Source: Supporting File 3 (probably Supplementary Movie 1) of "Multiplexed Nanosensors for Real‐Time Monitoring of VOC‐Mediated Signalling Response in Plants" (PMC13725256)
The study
The authors infiltrate carbon-nanotube optical sensors into a leaf of living pak choy (Brassica rapa subsp. chinensis), place it near other plants, and follow hydrogen peroxide (H2O2, a ROS) and salicylic acid (SA) during exposure to the neighbours' volatiles.

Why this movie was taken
It is the mint (spearmint) neighbour condition. Two areas of one 3-week-old leaf are shown: left panel, ROS (H2O2) sensor, purple-orange-yellow; right panel, SA sensor, cyan-green. The near-infrared sensors are quenched by their analyte; the colours are probably maps of concentration calculated from quenching, not raw fluorescence, but the file does not say so and the visible frames have no colour bar. In the experiment, two spearmint plants were put beside the receiver after 15 min of baseline, then imaged for 2 h. The printed clock, 00:00 to 02:14, is evidently hours:minutes. No scale bar; the laser spot radius was about 13.5 mm.

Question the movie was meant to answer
Do the ROS and SA signals in the leaf change after mint plants are placed nearby, and if so when and where?

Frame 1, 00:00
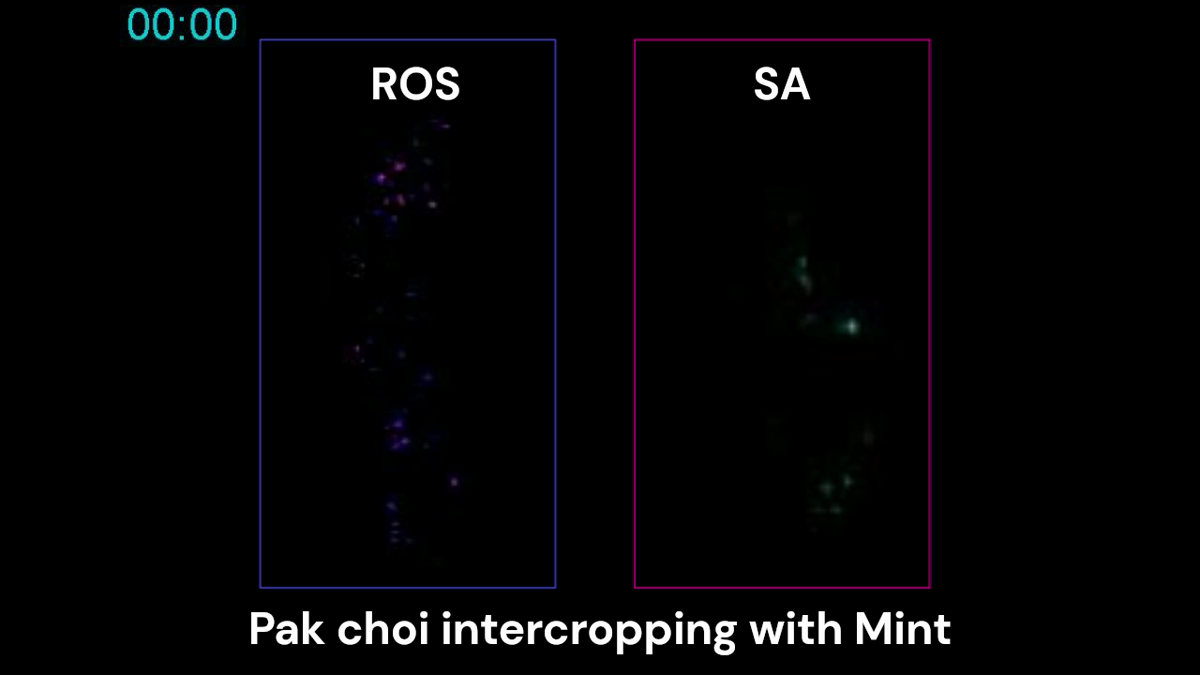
The pak choi leaf is still unexposed and shows only low, patchy H2O2 and SA signals, if brightness here maps concentration; at 00:00 it should be in the 15 min baseline before the mint arrives. The sensors were infiltrated into the mesophyll, where living cells border air spaces that open to the outside through stomata. In plants generally, chloroplasts, peroxisomes and plasma-membrane NADPH oxidases (RBOHs) make H2O2, while catalase and peroxidases keep it low. Stress-induced SA is made more slowly: in Arabidopsis, a fellow crucifer, isochorismate is made in chloroplasts, probably exported by EDS5, and turned into SA by way of cytosolic PBS3 (PMC11416591). The two signals can reinforce each other during defence.

The experiment asks whether spearmint volatiles, typically monoterpenoids such as carvone and limonene, shift this balance in an unwounded neighbour. In Arabidopsis, leaf aldehydes from wounded plants enter through stomata and raise calcium in guard cells, then mesophyll (PMC10582025); whether mint terpenoids act through such a route and RBOHs is a hypothesis here.

The ROS sensor reports faint, scattered foci along the infiltrated strip, slightly stronger near one end. The SA sensor reports fewer foci, one clearly brightest, in a separate area of the same leaf. These spots could be locally active tissue, uneven sensor loading or sensors still settling, so later change at each site will be more informative than their present pattern.

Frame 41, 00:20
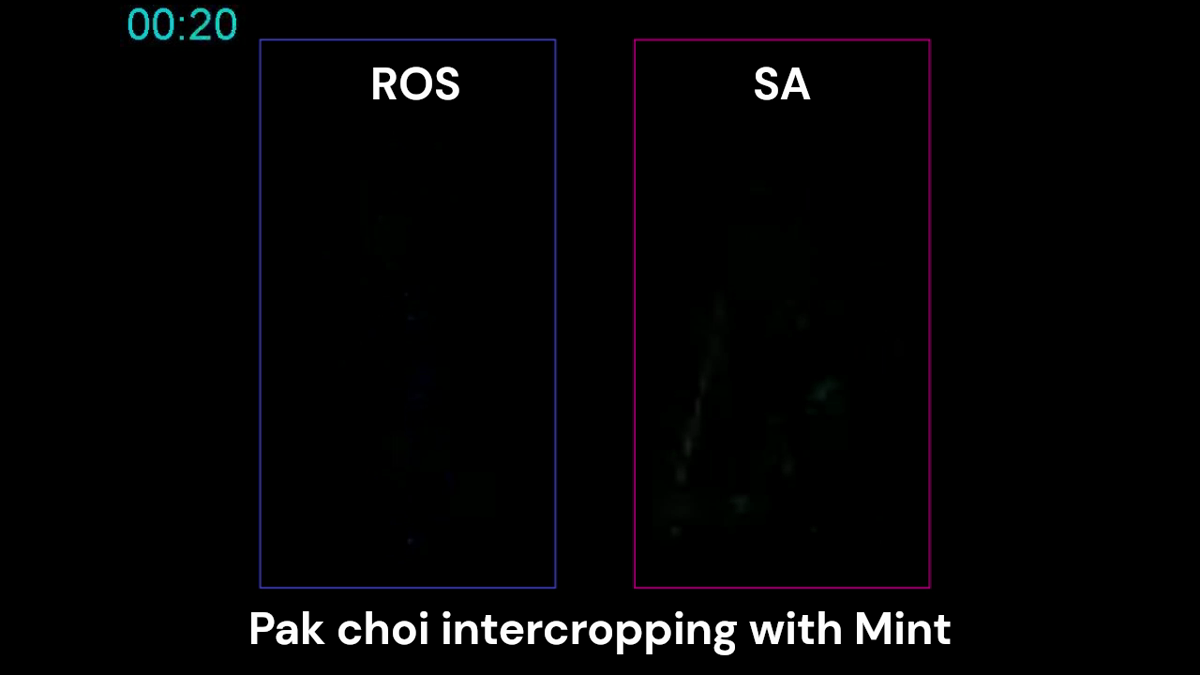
The leaf first settles to a quieter baseline, then the SA sensor begins to report weak activity at new sites around the time the mint arrives. The opening H2O2 foci fade within about 6 min and stay near background through 00:20. Catalase and peroxidases could clear H2O2 that fast, but the SA foci fade in parallel in a separate area, and SA turnover is usually slower. A shared cause, such as recovery from handling or sensor settling under the laser, is therefore more likely.

At 00:15-00:16, essentially at the scheduled mint placement, faint SA signal appears at two or three points, and by 00:20 it forms a narrow line with a few scattered foci, mostly away from the earlier ones. The line might follow a vein or the infiltration edge. New synthesis seems too quick an explanation; local SA redistribution or leaf disturbance during placement remains possible. The coincidence cannot be resolved to the minute: earlier pak choi work with such sensors averaged 10 time points (PMC10997764), which would be 5 min here if the same was done. No H2O2 rise precedes SA in the sampled tissue.

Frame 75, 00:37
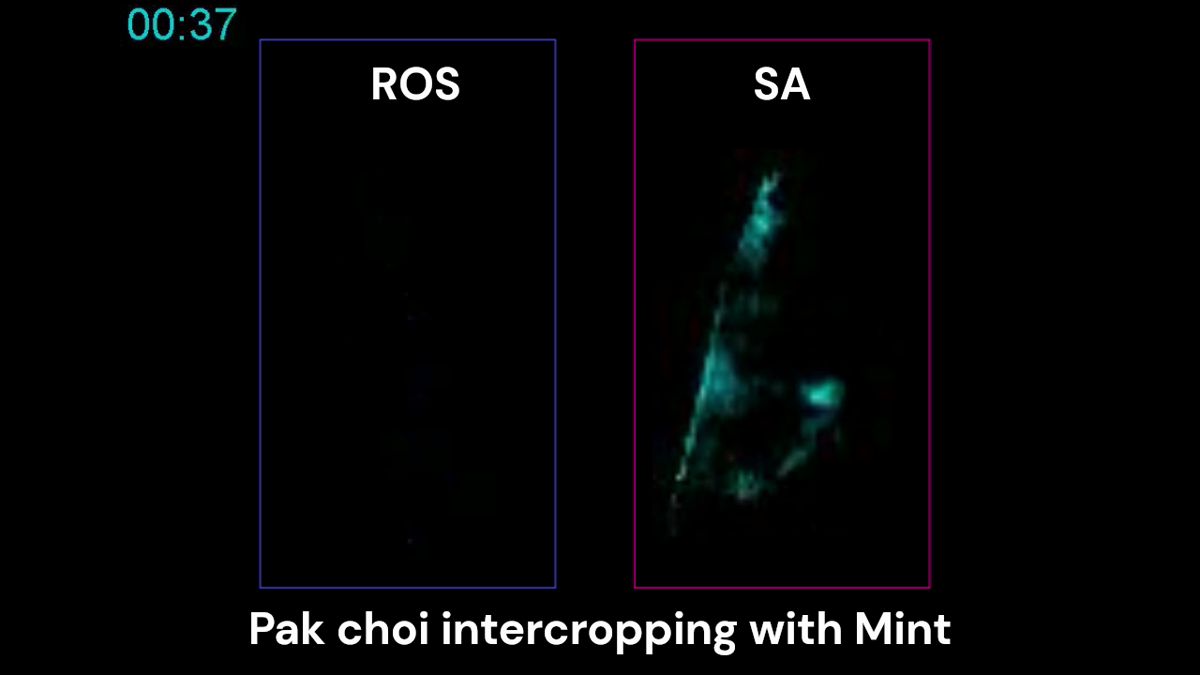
The leaf is now accumulating SA at discrete sites, while H2O2 stays at background. From 00:20 to 00:37, about 5 to 22 min after the scheduled mint placement, the SA sensor brightens steadily along the line, in a patch on one side of it, at a compact focus and at the far end of the strip. By 00:31 an arc below the focus has joined in. These sites mostly intensify in place, with modest local broadening, so separate groups of mesophyll cells are probably raising SA rather than passing on a travelling wave.

This sustained rise makes a brief placement disturbance less likely than I suggested. Release of SA from stored glucosides or methyl salicylate could be this fast; gene induction for new synthesis usually takes longer. The one-sided patch suggests the line is a vein or loading boundary. The quiet ROS area argues against drift common to both sensors, but not SA-sensor drift, and a local H2O2 trigger elsewhere could be missed.

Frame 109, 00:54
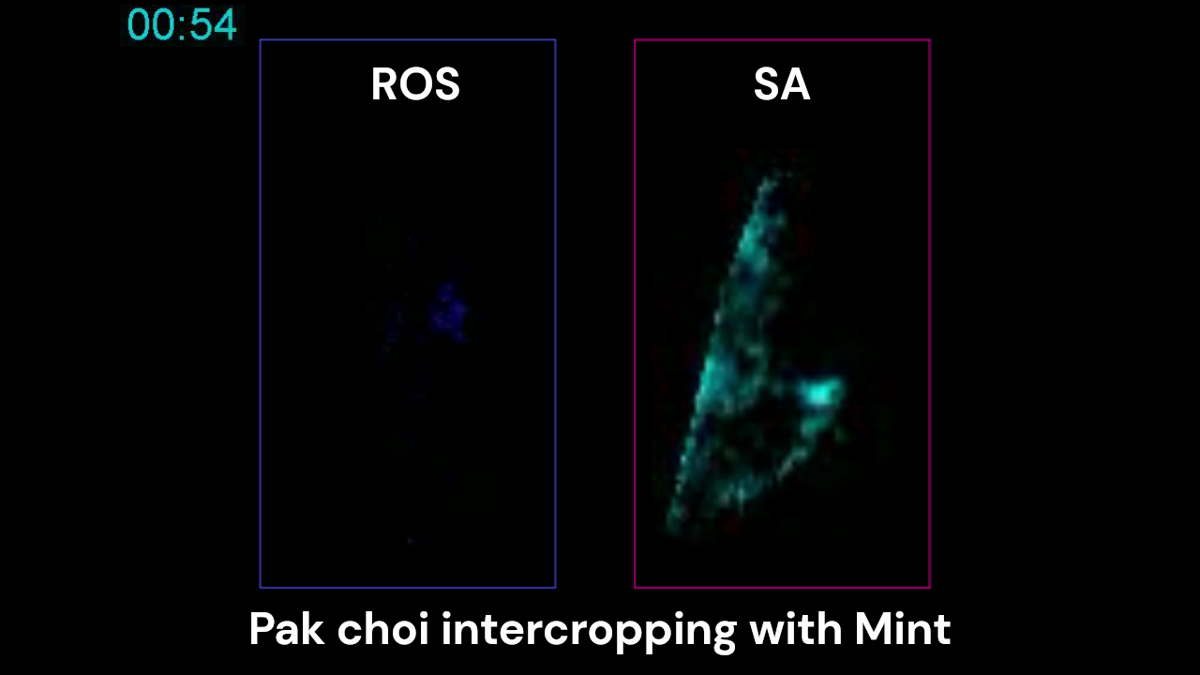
The leaf's SA response spreads from separate sites into an almost continuous zone, peaks, and starts to ebb just as a local H2O2 rise appears elsewhere in the leaf. Between 00:37 and about 00:48, SA signal fills much of the tissue between the patch and the far end of the strip and strengthens along the arc, raising the mapped signal over the area by about three quarters. Neighbouring mesophyll probably crossed the detection threshold later, or received SA through apoplast and plasmodesmata. By 00:54 the signal has slipped by 5-10%, mainly in the patch, at the far end and at the arc's end nearest the line, while the compact focus stays brightest. Release giving way to re-glucosylation would fit; a saturated sensor would have stayed level. The still-sharp edge and dark pocket may mark veins or uneven loading.

From about 00:48, some 33 min after scheduled mint placement, one H2O2 patch emerges and strengthens through 00:54, with fainter signal beside it. Its confinement argues against general sensor drift. SA can restrain H2O2 scavenging or promote RBOH activity, but separate areas and different sensor sensitivities mean this order does not establish cause.

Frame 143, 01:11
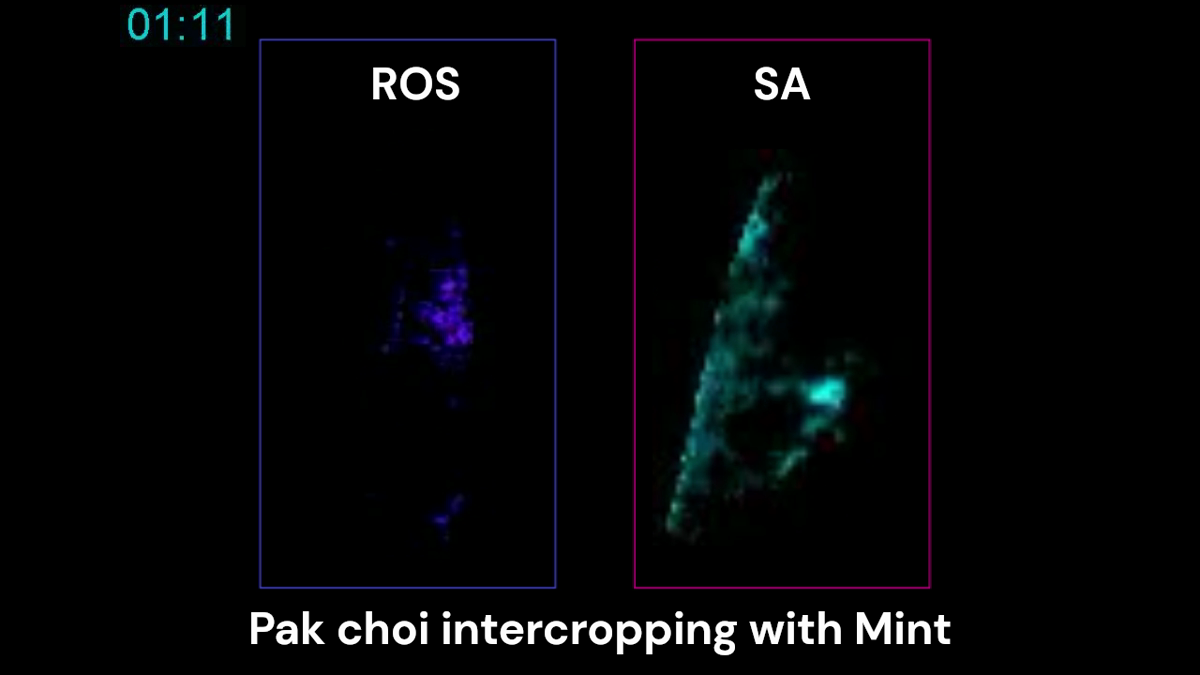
The leaf keeps building H2O2 at a few local sites while SA declines in much of its responding zone, though not at its compact focus. The first H2O2 patch strengthens and broadens modestly through 01:11, about 56 min after scheduled mint placement. A small second site emerges at 00:57-00:59, far along the strip with mostly quiet tissue between. Stress-induced ROS waves in pak choi travelled at 0.08-1.20 cm/min (PMC10997764), so this slow, separated rise looks more like local activation. Because cells scavenge H2O2 quickly, its persistence suggests sustained production, perhaps by RBOHs, or weakened scavenging.

SA falls by about a further tenth over the area. The patch beside the line loses roughly 30%, and the end of the arc nearest the line nearly disappears, whereas the compact focus gains about 20%. Glucosylation, hydroxylation or methylation could now exceed SA supply in the fading tissue while release continues at the focus. Opposite trends between sites, and between the two sensors, argue against one drift shared by all of them over this interval, but separate areas cannot show whether SA and H2O2 regulate each other here.

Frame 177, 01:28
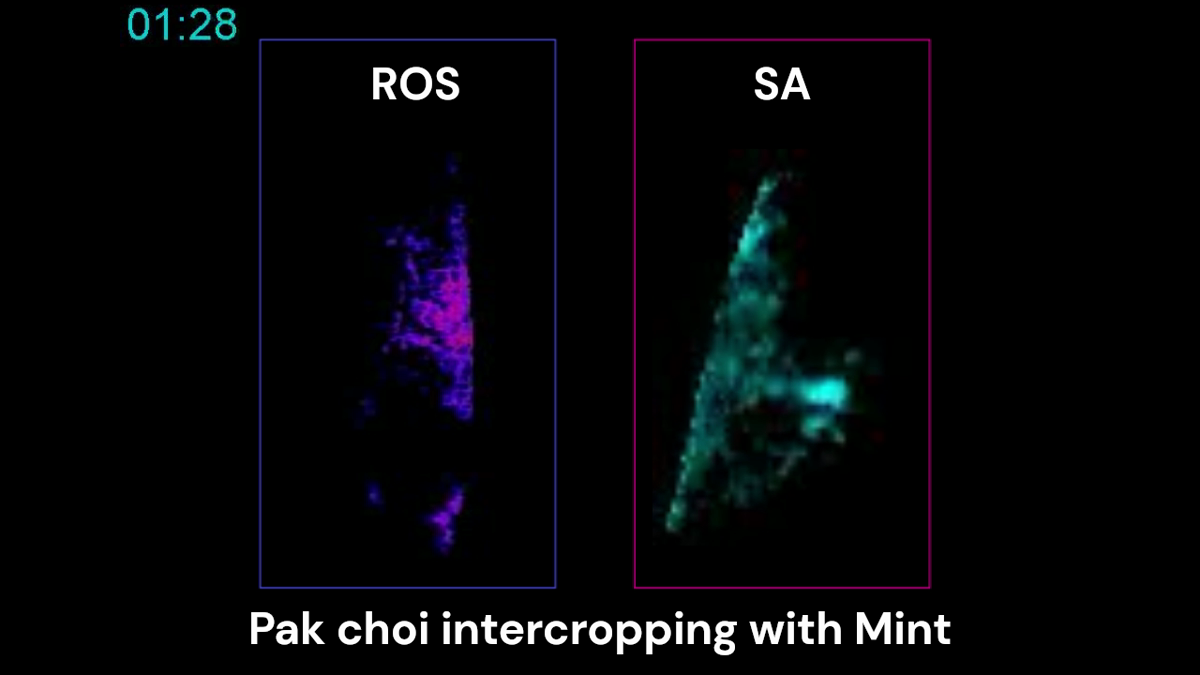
The leaf now recruits more tissue into the H2O2 response and resumes raising SA, so the two signals climb together for the first time. From about 01:14 to 01:19, H2O2 signal extends from the main patch along its straight margin; it then strengthens there and also appears farther inward and toward the near end, nearly tripling the responding area by 01:28. The distant second site rises in parallel, and small sites appear across the strip.

Along the margin, onset runs roughly outward from the first patch, with some tissue responding out of order. If the whole zone lies within the laser spot, that spread is at most about 0.2 mm/min, slower than pak choi's known ROS waves (PMC10997764). Slow RBOH-calcium relay or diffusion could fill the margin, whereas rises across a quiet gap fit a shared stimulus better.

The SA decline has reversed: mapped SA rises by about a third, mostly in the tissue leading to the compact focus and toward the far end. The middle of the outer arc fades slightly. Renewed release is plausible, and by now new synthesis would be possible too, but a simultaneous rise in both sensors could also come from a shared reference or illumination drift.

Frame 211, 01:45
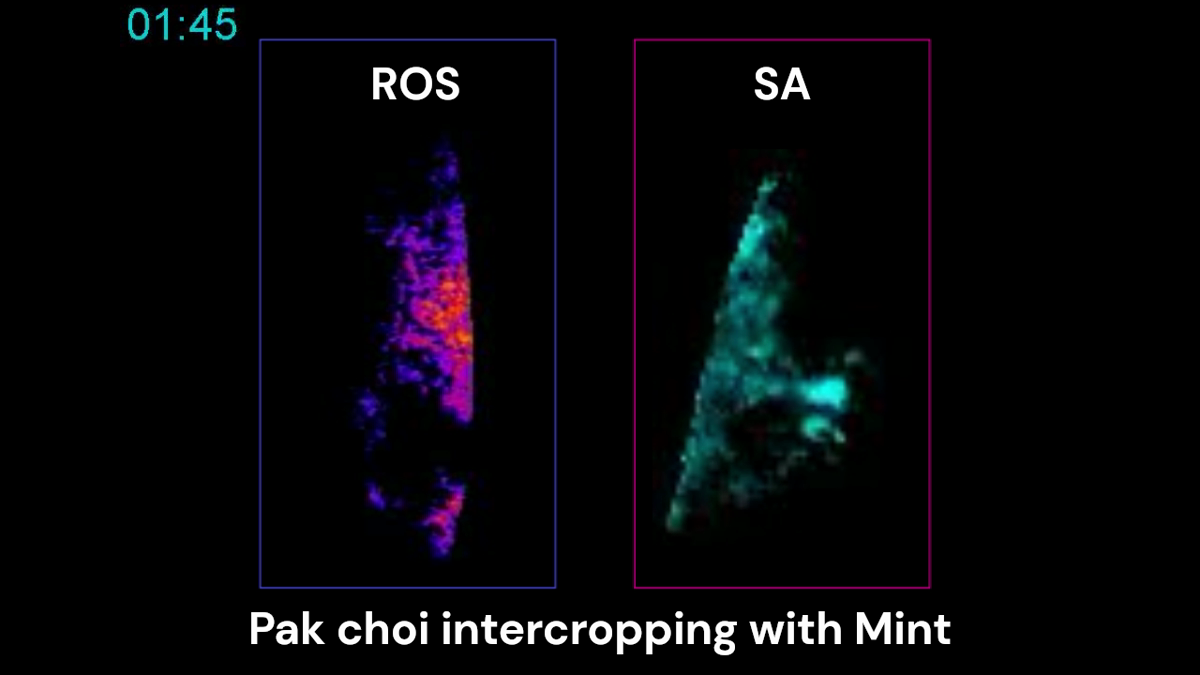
The leaf's H2O2 response keeps climbing without a plateau, nearly doubling in mapped signal from 01:28 to 01:45, while SA edges up by about a tenth. By 01:45, about 90 min after scheduled mint placement, the core of the main H2O2 patch is strongest and the smaller sites have intensified with it. Weak sites at the near end of the strip and on the side opposite the straight margin have strengthened, and from about 01:40 signal begins to reach from the opposite-side site into the quiet tissue beyond it.

The early core stays strongest, yet weaker tissue gains proportionally more. A drift that merely scaled one fixed pattern would keep proportions constant, so later recruitment of mesophyll is more likely, although a display cut-off for weak signal could mimic it. Separate sites rising together still favour a common stimulus, with slow local spread around them. A rise this slow leaves time for new gene expression, so increased RBOH or cell-wall peroxidase activity is possible, as is declining scavenging capacity.

SA rises most clearly just below the compact focus and in the main zone toward the far end, while the patch beside the line stays flat. SA supply therefore still modestly exceeds removal in part of its area, without a surge to match the H2O2 rise.

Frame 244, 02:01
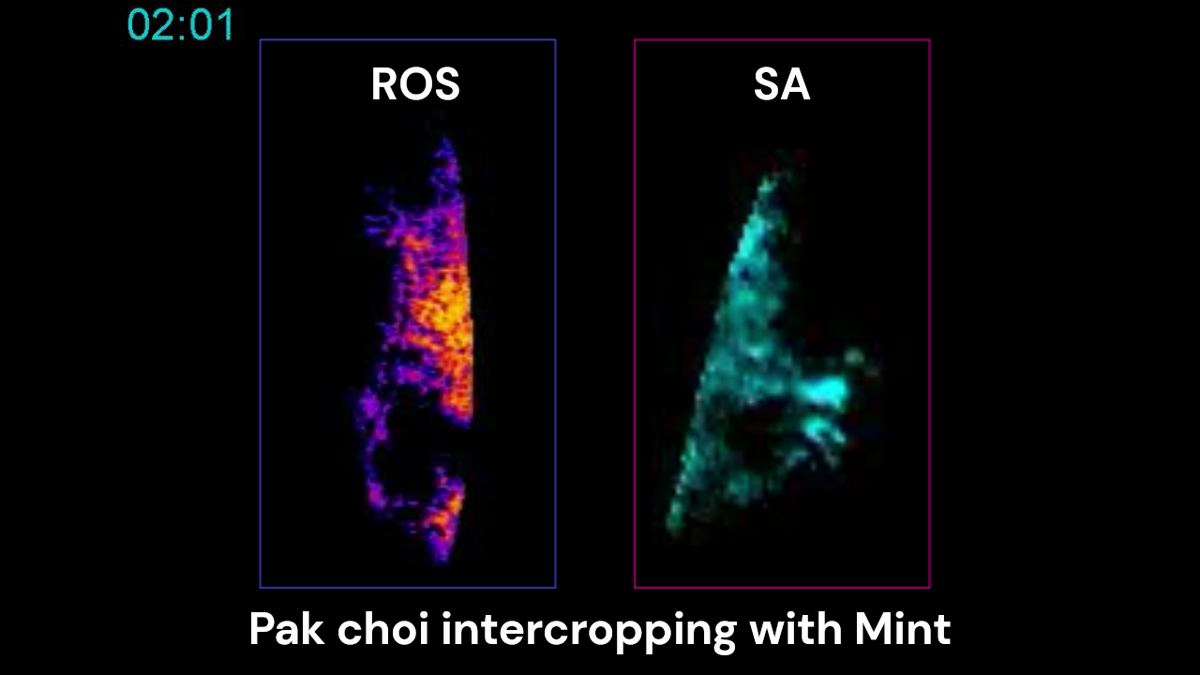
The leaf is still accumulating H2O2, with no plateau 106 min after scheduled mint placement, so production probably continues to outpace removal. The core of the main patch reaches its strongest signal yet, and by 02:01 the tissue along its straight margin has intensified too. A thin strip of tissue opposite that margin fills inward from the site at each of its ends and closes at about 01:56, nearly linking the main patch to the distant site. This ordered filling fits slow, short-range recruitment of neighbouring cells, by relay or diffusion, although tissue graded in response or sensor loading could cross the detection threshold in the same order. It is far slower than a travelling ROS wave.

The strip skirts a pocket that stays silent. Living mesophyll there could be scavenging H2O2 effectively, but poor sensor loading or tissue altered by infiltration is at least as likely, especially as the SA area has a similar dark pocket.

SA also keeps rising, by about a fifth over its area. The tissue just below the compact focus gains most, the main zone toward the far end strengthens, and the faded arc recovers, so its decline was not permanent. Renewed release or synthesis of SA could explain this; a drift shared with the ROS sensor remains possible.

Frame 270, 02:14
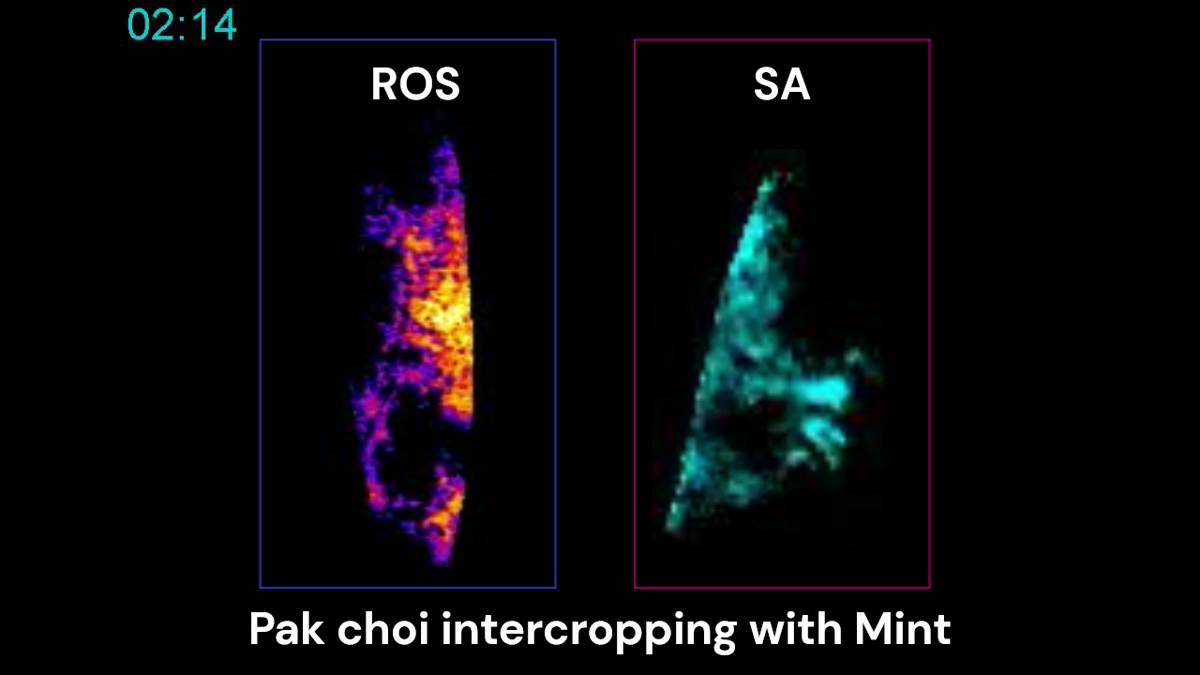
The leaf ends the recording with both signals still rising 119 min after scheduled mint placement. H2O2 climbs by about a quarter from 02:01, reaching its highest signal in the core of the main patch and along its straight margin. Responding territory grows by only about a tenth and the silent pocket persists, so mesophyll already responding is mainly deepening its accumulation, probably because production still exceeds scavenging.

SA rises by nearly a fifth across most of its area, including the main zone, the arc and the tissue near the line, and stays strongest in the compact focus and the tissue just below it. SA release or synthesis therefore appears to outrun conjugation rather than balance it. Because both sensors climb together, a shared stimulus and a shared drift remain hard to separate.

Over the whole movie, both signals rise after scheduled mint placement: SA within minutes, with a dip in the middle and a second climb, and H2O2 after about 33 min. Attributing either to mint volatiles needs a no-neighbour control, and the separate areas leave any SA-to-H2O2 link unproven.

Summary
Pak choi mesophyll balances H2O2 production (chloroplasts, peroxisomes, RBOHs) against scavenging, and SA synthesis or release against conjugation. If brightness maps concentration, faint opening foci of both signals fade within about 6 min, probably recovery from handling or sensor settling. SA then appears at 00:15-00:20, essentially at the scheduled mint placement. It intensifies in separate sites, joins into a nearly continuous zone, peaks at about 00:48, dips by roughly a fifth to about 01:08, and climbs again to the end, finishing at nearly twice its first peak in mapped signal. Early release from stored conjugates fits the fast start, as proposed for heat- and light-stressed pak choi (PMC10997764), but is unproven; later synthesis could add to it. H2O2 stays near background until about 00:48, when one patch emerges in the separate ROS area. A distant site follows at 00:57-00:59. From about 01:14 more tissue responds, and H2O2 is still rising at 02:14. Separate sites start on their own, then slow filling extends around and between them.

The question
Partly answered. Both signals change after scheduled mint placement. SA rises first, within minutes, along a line, in a neighbouring patch and in a compact focus (clear at 00:37), ebbs in parts of its zone (01:11), then rises again more widely (01:28 to 02:14). H2O2 begins about 33 min after placement in one patch beside a straight margin, is joined by a distant site (01:11), and spreads and strengthens through 01:45 and 02:14. The movie shows when and where each sensor responds within its own area, but not that mint volatiles caused it. Placement is not visible, SA starts almost at that moment, and there is no no-neighbour control or colour bar. The companion basil recording also ends with both signals rising, so a late climb is not specific to mint. In earlier pak choi work, buffer-infiltrated leaves showed no significant SA-sensor change over 6 h (PMC10997764), which argues against inherent SA-sensor drift but does not replace a control here.

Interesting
1. SA rises about 30 min before H2O2. With basil the lag is only about 5 min (SA from about 00:20, H2O2 from about 00:25), so a fixed difference between the sensors is unlikely to explain the mint delay, though loading may differ between leaves. Early SA could prime H2O2 production, but confidence in a causal link is low. Test: co-locate both sensors, and repeat in SA-deficient (NahG) and RBOH-inhibited leaves.

2. H2O2 rises at separated sites, then fills outward along the margin and inward from both ends of a thin strip. A shared stimulus could start the sites and slow relay or diffusion extend them; graded tissue crossing a threshold could look similar. Any spread is far slower than known pak choi ROS waves. Confidence is high in the pattern, low to moderate in the interpretation. From about 01:12 both sensors climb together, so shared drift must be excluded. Test: add calcium imaging and RBOH inhibition, with an analyte-insensitive nanotube as reference.

3. Each area keeps a dark pocket partly ringed by responding tissue, and a straight edge. The pockets may be tissue pressed during infiltration, poorly loaded tissue or strongly scavenging cells. The edges may be major veins limiting sensor spread; in earlier work the two sensors were infiltrated on either side of a secondary vein (PMC10997764). Confidence is moderate that infiltration or leaf anatomy contributes. Test: map raw sensor fluorescence, veins and cell viability, then apply H2O2 and SA directly.

